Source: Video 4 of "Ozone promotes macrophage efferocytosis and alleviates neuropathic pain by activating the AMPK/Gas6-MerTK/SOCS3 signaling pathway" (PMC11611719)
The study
The authors test whether medical ozone affects nerve-injury pain in mice and, in culture, whether it affects how mouse bone marrow-derived macrophages (BMDMs) take up apoptotic cells, and whether AMPK and MerTK signalling is involved.

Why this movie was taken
It is the live-imaging part of the uptake assay, comparing treatments. The frames are labelled "Ozone". By the shared caption, BMDMs from wild-type mice got LPS (1 µg/ml, 6 h) as an inflammation model, then ozone (30 µg/ml, 4 h); the label does not mention LPS, so its use here is inferred. Mouse bone marrow neutrophils, made apoptotic with UV and labelled with BCECF (green; a pH-sensitive dye, used here as a cell label), were then added. Single panel: green over a grey transmitted-light image in which the BMDMs are unlabelled. A white arrow is drawn on the frames; its target is not explained. Frame interval, total duration and scale are not given.

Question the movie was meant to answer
How do ozone-treated macrophages behave towards apoptotic neutrophils, and what happens to the green-labelled cells over time?

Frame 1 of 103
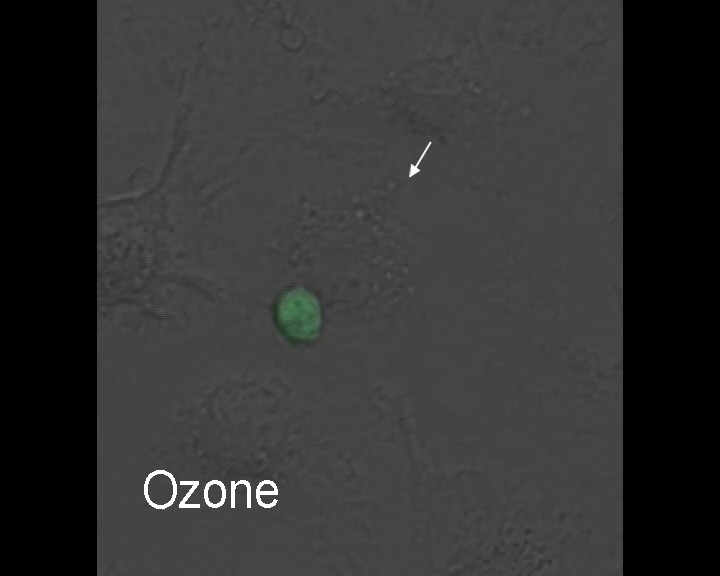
This culture tests efferocytosis, the clearance of dying cells by macrophages. The unlabelled macrophages lie thinly spread on the substrate, showing only granular cell bodies, probably rich in vesicles and organelles, and faint edges. Among them sits one BCECF-labelled neutrophil, compact and rounded as expected of a UV-killed apoptotic cell. It fills fairly evenly with dye, so its membrane is probably still intact enough to hold BCECF, and its interior is not strongly acidic.

In other work, apoptotic cells expose phosphatidylserine, which Gas6 or protein S bridges to MerTK on the macrophage. Signalling through Rac then drives actin to wrap the corpse, and the resulting phagosome acidifies and digests it. LPS can trigger MerTK cleavage (PMC11050108), which would impair uptake; the study asks whether ozone alters clearance, and whether AMPK and MerTK are involved. A companion movie is labelled "LPS+Ozone", so these macrophages, labelled only "Ozone", probably received ozone without LPS.

At this point, the neutrophil lies beside the granular body of a central macrophage, which the arrow probably marks. Its sharp, dark-rimmed outline suggests that it is still outside, at most touching the macrophage's thin margin; no cup is visible around it. Once engulfed, the neutrophil's BCECF could dim through acidification as well as digestion, though leakage or bleaching would also dim it.

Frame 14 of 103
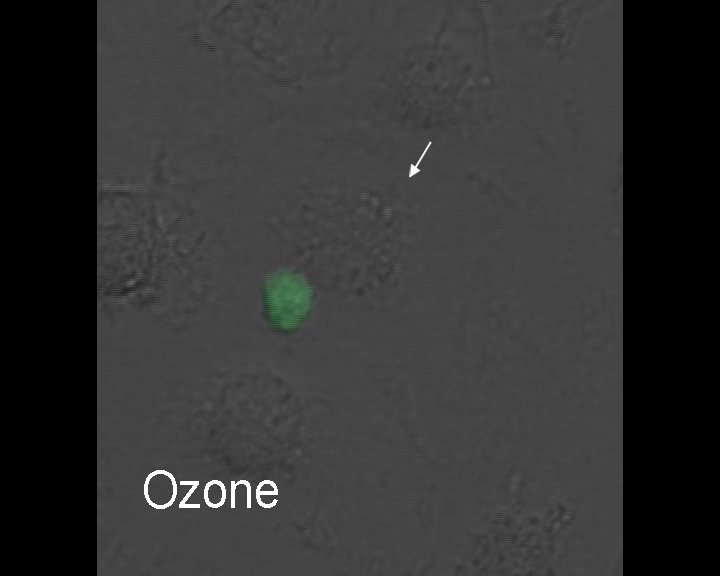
The macrophages are actively remodelling their edges, and one probably touches the neutrophil without taking it up. The most active is the neighbour away from the central macrophage. Early on, around frame 2, it reaches out a thin strand whose end meets the neutrophil's near edge; within a frame the strand is fainter or gone, and its other ruffles and short processes stop short of the corpse, while its long upper process shrinks to a faint remnant. Such cycles probably reflect Rac-driven actin assembly and retraction as the cell surveys its surroundings. A probe that touches a corpse and withdraws shows that contact alone did not trigger capture; nothing here shows that it was steered by signals from the corpse.

The central macrophage's granules rearrange, and the neutrophil shifts by only about a third of its diameter, remaining beside the granular body. That is compatible with loose tethering to a thin margin, but also with passive movement. The neutrophil stays rounded and its BCECF shows no sustained dimming, so there is no sign of acidification or digestion. Its dark rim is softer now, but the rim changes with focus, so this is not evidence of engulfment.

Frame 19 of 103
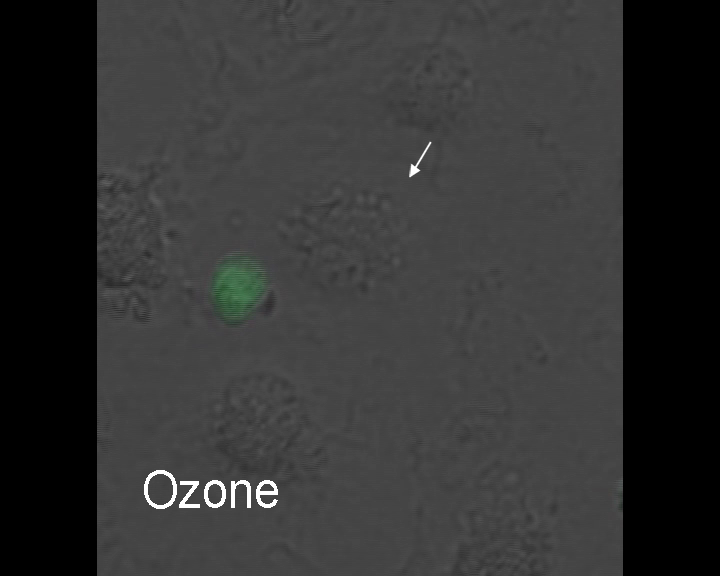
The neutrophil leaves the central macrophage's side and moves about one cell diameter toward the more active neighbour, which now looks the likelier one to capture it. It barely moves at first, then makes nearly all of this shift in the last step while the macrophage bodies hold their places, so stage drift is not the cause. Any attachment to the central macrophage must therefore have been weak or reversible.

Shortly before, a faint, thin strand appears between the neighbour and the neutrophil, and the neighbour then pushes out a rounded ruffle at its lower edge. A retracting process, pulled by actin flow and myosin, could have drawn the corpse in, but the strand is not visible during the move, so a current in the medium remains possible. A dark body now borders the neutrophil's trailing side: perhaps a bleb or debris, or its own edge displaced because the two channels were recorded at slightly different moments. BCECF remains bright, and no cup encloses the neutrophil.

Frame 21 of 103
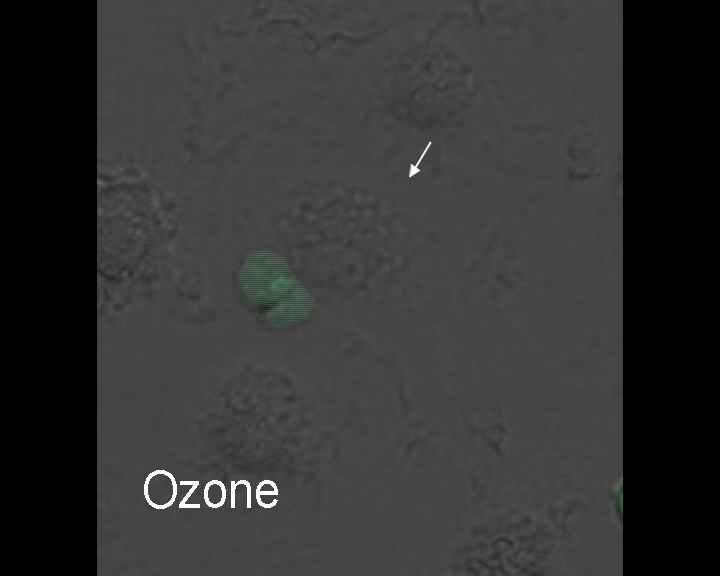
The neutrophil is not being held by the active neighbour: after staying put for one frame, it swings back toward the lower margin of the central macrophage in a single step. This weakens my earlier suggestion that the neighbour was the likelier captor. A fast reversal while the macrophage bodies stay in place fits a corpse that is loose, or held by a slack tether, and is pushed by the medium or tugged by a thin process; no pulling process is visible.

BCECF now forms two overlapping discs, each dimmer than before but nearly the size of the original cell, and brightest where they overlap. This is probably one moving neutrophil caught at two positions in a blended frame, so the dimming is not evidence of acidification. Apoptotic fragmentation or a second corpse arriving remains possible. The neighbour keeps remodelling its ruffles, but no cup surrounds the neutrophil. A second labelled cell edges into view at the far margin.

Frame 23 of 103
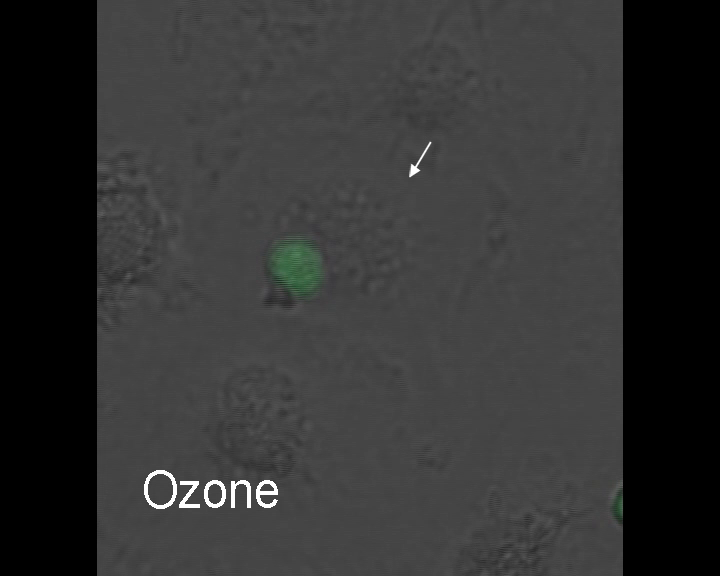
The neutrophil is back against the granular body of the central macrophage and stays there over two consecutive frames, so contact is re-established, perhaps through the bridged phosphatidylserine receptors. Most of the approach happens in the first step and little in the second. That would fit a corpse caught by a sticky margin, or one drawn in by a retracting process, but no process is visible and it could still drift off again. No cup encloses it, and its overlap with the macrophage's edge cannot show whether it is inside.

BCECF is again a single bright disc of about the original size, which supports one moving cell caught twice rather than fragmentation or a second corpse, and argues against dye loss or acidification so far. The dark body stays nearly where it was while the neutrophil swings past it, from one side to the other, yet the two remain in contact. It is therefore not an edge shadow carried along by the moving cell. Debris or a fixed point of attachment, around which the corpse turns, fits better. The active neighbour keeps reshaping its ruffles without following the corpse.

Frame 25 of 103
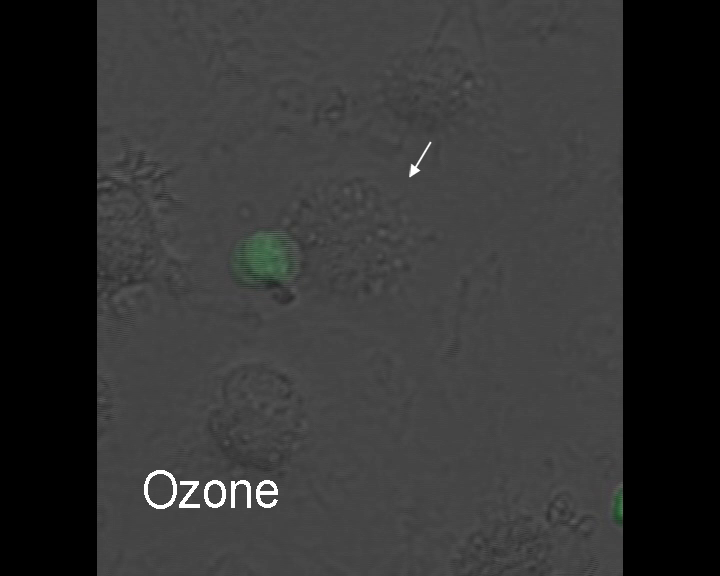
The neutrophil is slipping outward again from the central macrophage's granular body, by roughly half its own diameter over two steps and back toward the active neighbour. The contact I described as re-established was therefore loose, and no firm synapse or phagocytic cup has formed.

The dark body stays almost in place while the neutrophil slides from one side of it to the other. The corpse may be pivoting on a short anchor, perhaps an adherent bleb or a bit of macrophage margin, which would explain why it swings without drifting off; unattached debris that it rolls past is also possible. BCECF again shows two overlapping, paler discs, which fits one moving cell blended at two positions, so it does not indicate acidification.

The neighbour now raises finger-like folds along its upper edge, probably actin-driven, and a curled ruffle appears beside the macrophage near the second labelled cell. Neither is directed at this corpse.

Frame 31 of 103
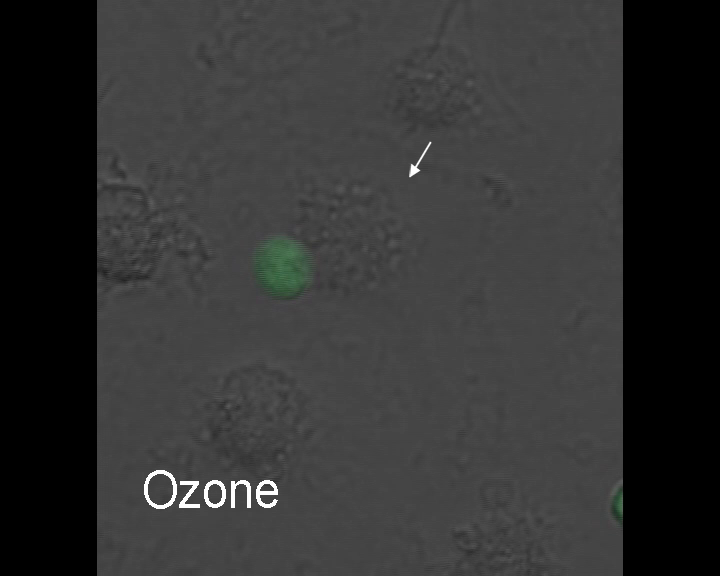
The neutrophil swings once more against the central macrophage, then settles beside its granular body and moves only slowly for the last few frames. This calmer phase could mean that adhesion is strengthening, or only that the disturbance has eased. BCECF returns to one full-sized, bright disc, again arguing against fragmentation or dye loss. No cup or sealed phagosome is visible.

The dark body shrinks to a remnant at the neutrophil's edge and then disappears, yet the corpse does not drift away. This weakens my idea that it was the anchor; it was more likely debris or a bleb that detached, moved out of focus or became hidden beneath the cell.

Meanwhile the neighbour withdraws its upper folds and pushes a broad, looping ruffle toward the corpse, probably through branched actin assembly. It stops short, leaving a clear gap, and the neutrophil's last small shift is away from it, so the neighbour is reaching but not capturing. Whether the direction is a response to the corpse or chance cannot be told.

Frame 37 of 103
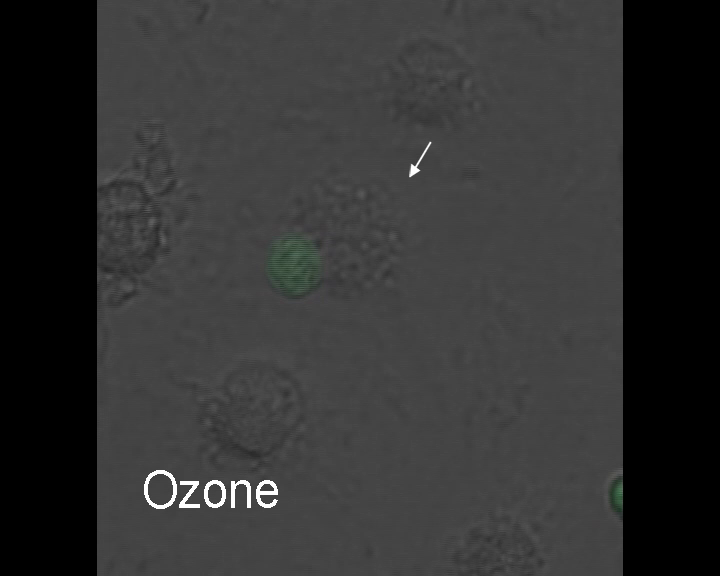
The neutrophil abruptly loses much of its BCECF signal, the first dimming that movement does not readily explain. It stays bright beside the central macrophage, edging slightly closer, then fades in the last step as one disc of about the same size and place. The second labelled cell remains bright, so a general drop in illumination is unlikely.

Loss of dye through a failing membrane, as in secondary necrosis, would fit an abrupt drop without shrinkage. Acidification in a newly sealed phagosome could also quench BCECF, but no cup or closure is visible, and the unknown frame interval leaves the true speed open. With only one dim frame, the loss may yet prove transient. The longer stay at the macrophage's side favours firmer adhesion, though not engulfment.

The active neighbour withdraws its ruffle facing the corpse and instead builds a looping process above and a smaller fold below. This redeployment of actin makes its earlier reach look like general probing rather than sustained pursuit.

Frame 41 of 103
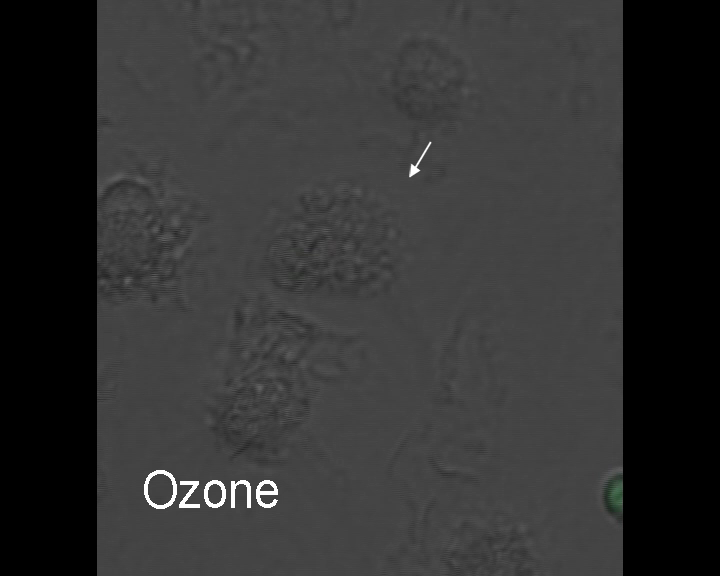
The neutrophil's BCECF loss is sustained and nearly complete, so it was not a transient dip. Less than a tenth of its earlier signal is left after the first step, and the weak, mottled residue then fades to almost nothing. The second labelled cell stays bright, arguing against lost illumination. A faint, granular, rounded outline of similar size persists against the central macrophage, so the corpse has probably stayed in place rather than drifted away or been digested.

Briefly, around frame 39, a smooth contour bounds the mottled residue on its outer side with a clear crescent between them. It could be the corpse's own membrane lifting away as it ruptures, or a thin sheet of macrophage wrapping it; transmitted-light detail sharpens across the field at the same time, so focus may have revealed a margin that was already there. Secondary necrosis, with dye escaping through a ruptured membrane, fits so fast a loss from a corpse still at the macrophage's edge. Engulfment with acid quenching of BCECF remains possible, but without a closing cup the signal loss cannot be scored as uptake.

The macrophage below, quieter until now, raises spiky folds that broaden into a large protrusion reaching close to the central cell's lower margin. Rac-driven actin assembly probably powers it, perhaps prompted by contents leaking from the corpse, but the active neighbour also reshapes its ruffles, so general probing would explain both.

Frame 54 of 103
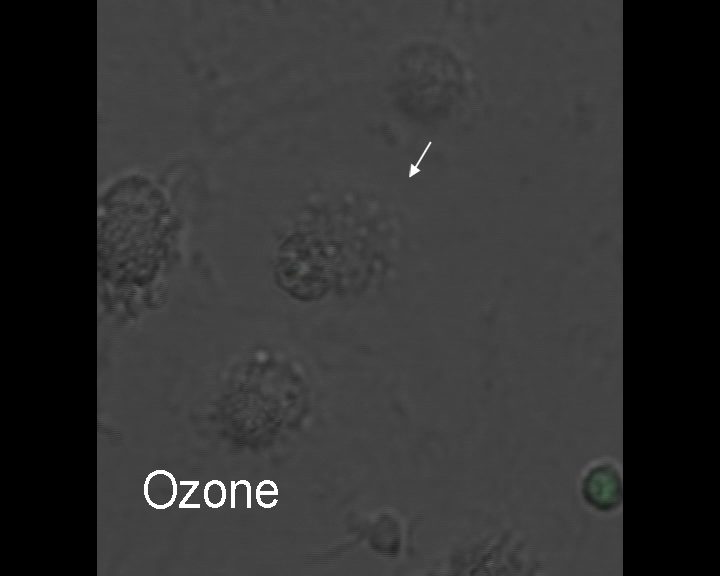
The dye-poor corpse has probably not been digested: a rounded, granular body with a sharpening outer edge emerges over the later frames at the central macrophage's margin, where the ghost lay. It is about as wide as the first neutrophil was while labelled, so a persisting corpse fits without any large swelling or shrinkage. A corpse inside a phagosome, or part of the macrophage itself gathering up, could look the same. BCECF is almost absent, and no cup is seen closing, so uptake remains unproven.

The lower macrophage's protrusion touches the central cell at the former corpse site, narrows to a ragged bridge, then withdraws, leaving its owner compact and rounded. Actin-driven extension followed by actomyosin retraction probably explains this. The corpse stays where it was, so the contact looks like a probe rather than capture, though transfer of small unlabelled fragments could not be seen. The active neighbour likewise extends and withdraws a ruffle toward the central cell, then reshapes its margin elsewhere, again favouring general surveying over pursuit.

The second neutrophil brightens as more of it enters the view, then loses almost half its signal by the end while staying round, so it is no longer a steady reference. Near the macrophage at the lower edge of the view, a tailed, dye-free body appears, perhaps the tip of a process or a dead cell that has lost its dye.

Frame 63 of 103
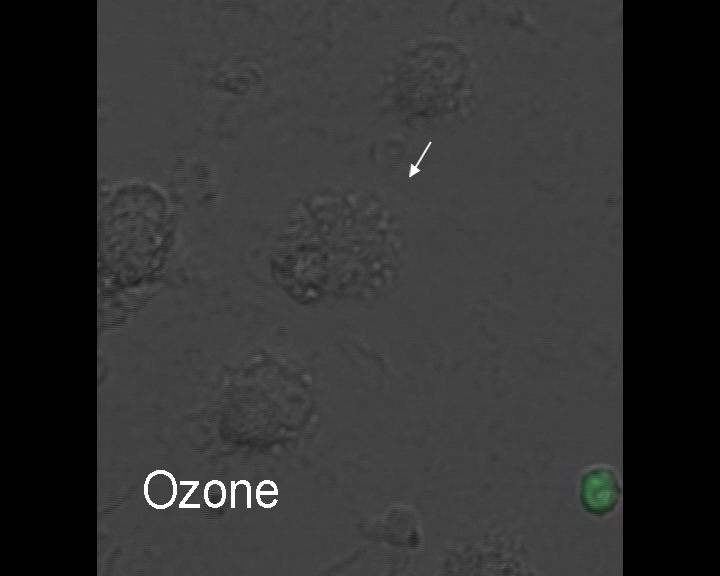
The central macrophage is probably drawing the former corpse site into its cell body: its granular cytoplasm spreads over the upper side of the rounded body, which still keeps a distinct outer rim facing away from the cell. Inside that rim a paler core develops, bordered by a few dark-edged granules. Envelopment or early breakdown of a corpse would fit, but so would the macrophage flattening and redistributing its own vesicles, or a focus change, since detail sharpens in the other macrophages too at the end.

The second neutrophil, free of any macrophage, dims further and then brightens beyond its starting level in two abrupt, single-frame steps without a matching change in its shape or outline. A change in fluorescence detection probably explains this better than pH. Brightness therefore cannot be compared directly across these frames. Even so, no BCECF returns at the first corpse's site when the second cell becomes brighter, supporting genuine dye loss or quenching there.

The lower macrophage still shows a smooth round compartment with a dark spot, perhaps its nucleus and nucleolus or a vacuole. No labelled material marks it as a phagosome.

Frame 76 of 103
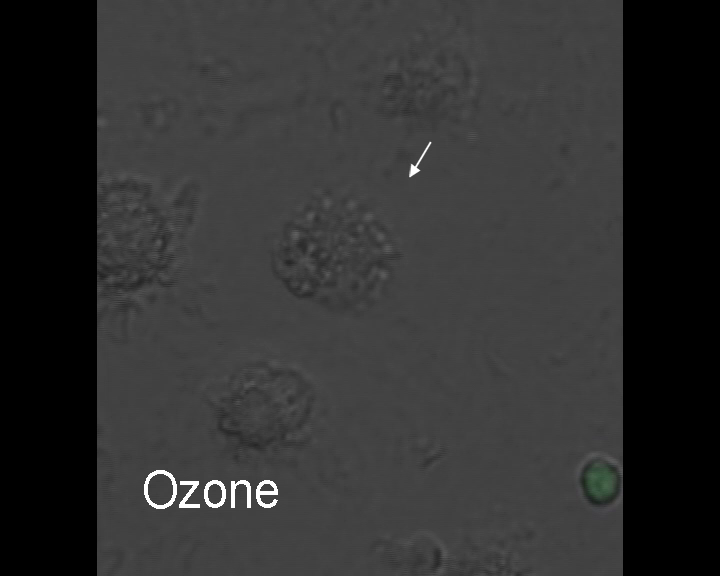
The central macrophage probably carries the remains of the first corpse inside it and may be breaking them down. A round, dark-rimmed body, close to the second neutrophil's size and smaller than the first corpse was while labelled, sharpens within its granular cytoplasm at the former corpse site. It then loses its rim and pale core over the last few frames, leaving scattered dark and bright granules behind an outer edge that still bulges, while the macrophage draws into a rounder, more compact form. A corpse condensing in a phagosome that then collapses as its cargo is digested would fit, and the sharpening body weakens my suggestion of simple vesicle redistribution. A vacuole or a focus shift remains possible, because other macrophages change texture at the same time and no BCECF marks the compartment.

The second neutrophil stays round and loses about 40% of its BCECF signal across these frames, most steeply near the end, without touching a macrophage. Bleaching, slow leakage or focus could explain this, so dimming alone is not evidence of uptake. The macrophage at the edge of the view changes from a smooth to a ragged margin and raises a fold, probably through renewed actin-driven ruffling.

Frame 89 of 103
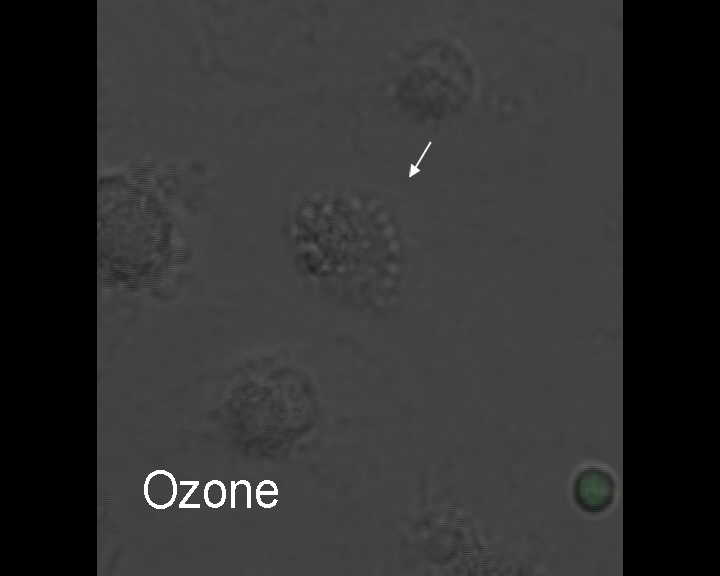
The central macrophage pulls the former corpse site inward: within about four frames, from 76 to 80, the outward bulge there disappears, that edge withdraws while the opposite edge holds its place, and the dense granular material shifts toward the cell's interior and upper side. A phagosome being carried inward along microtubules would fit, but so would actomyosin retraction of the macrophage's own margin.

Its granules then separate into a dense, rounded cluster on one side and an arc of bright vesicles along the opposite margin, while its lower cytoplasm becomes fainter. Some vesicles may be lysosomes or lipid droplets handling corpse material. The cluster is roughly as wide as the first neutrophil was or somewhat wider, so its size does not rule out corpse remains, but it contains no visible BCECF and could equally be gathered organelles. Its emergence weakens my reading of a phagosome already collapsed after digestion.

The second neutrophil dims further while keeping its round shape and size, and still touches no macrophage. Bleaching or slow dye leakage therefore becomes likelier, and BCECF loss alone is poor evidence of uptake. A small, rimmed, dye-free body lies against the macrophage at the lower edge of the view without visibly entering it. The macrophage at the side edge withdraws its fold early, then keeps fringing its margin with small ruffles, and the upper one gathers into a compact, rounded body.

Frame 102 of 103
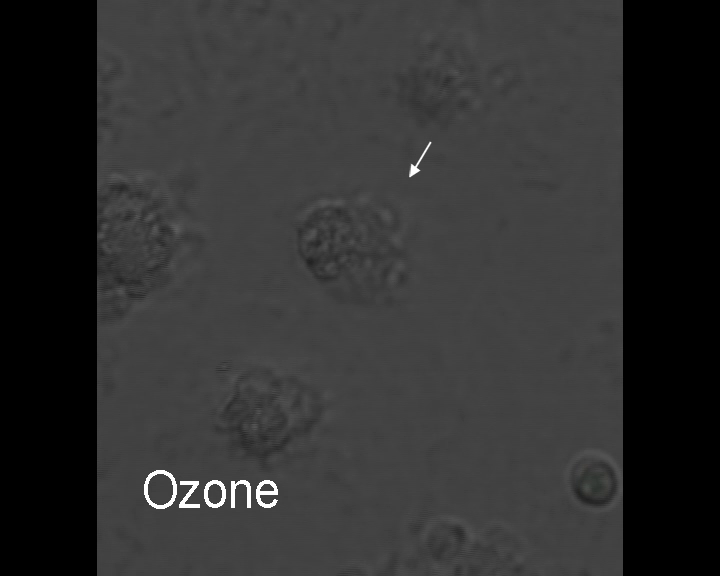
The second neutrophil loses nearly all its remaining BCECF without being engulfed. Its signal fades gradually while its round, rimmed outline persists, clear of any macrophage. Bleaching or slow dye leakage probably explains this, since phagosomal acidification cannot act on a corpse outside a phagosome. The first neutrophil's abrupt loss beside a macrophage, while this one stayed bright, still points to a separate event, either membrane rupture or quenching after uptake.

In the central macrophage, the granular cluster gains a smoother, sharper border, and the opposite arc of small bright vesicles gives way to fewer, larger bodies. Vesicle fusion during lysosomal processing could do this, as could clustering or refocusing. The cluster remains unlabelled and is about as wide as the first corpse was, so it could be that corpse in a phagosome or simply perinuclear organelles.

The edge macrophage keeps extending and withdrawing small processes, and the lower one becomes ragged, so surveying continues. The dye-free rimmed body stays beside the macrophage at the lower edge, not visibly taken in. Engulfment is plausible for the first corpse but unproven, and this panel alone cannot show an ozone effect.

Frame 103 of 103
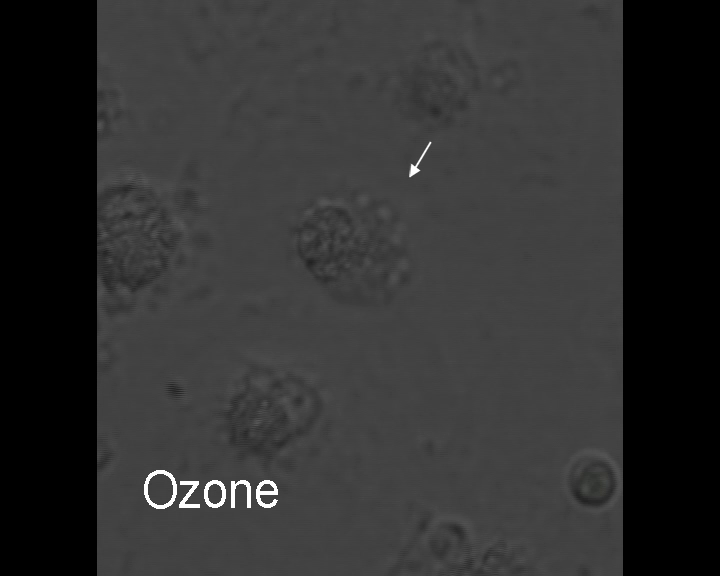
The macrophages take no further step toward clearance in this last interval; they only reshape their margins. The edge macrophage loses its short process facing the central cell and ends with a rounder border flanked by faint patches, probably thin ruffles or lamella slightly out of focus. The lower macrophage's smooth-edged lobe is still there, and its dark spot is easier to see. A lobe that persists in this way fits a lasting structure such as nucleus and nucleolus better than a transient vacuole, though focus may decide when the spot is visible.

In the central macrophage, the granular cluster stays put without BCECF, and the bright bodies on the opposite side hold roughly the same positions and look only slightly rounder. One frame of such change is no evidence for or against vesicle fusion.

The second neutrophil remains round, nearly dye-free and untouched, so the movie ends with one outlined corpse uncleared and the first one's fate, engulfment or rupture, unresolved.

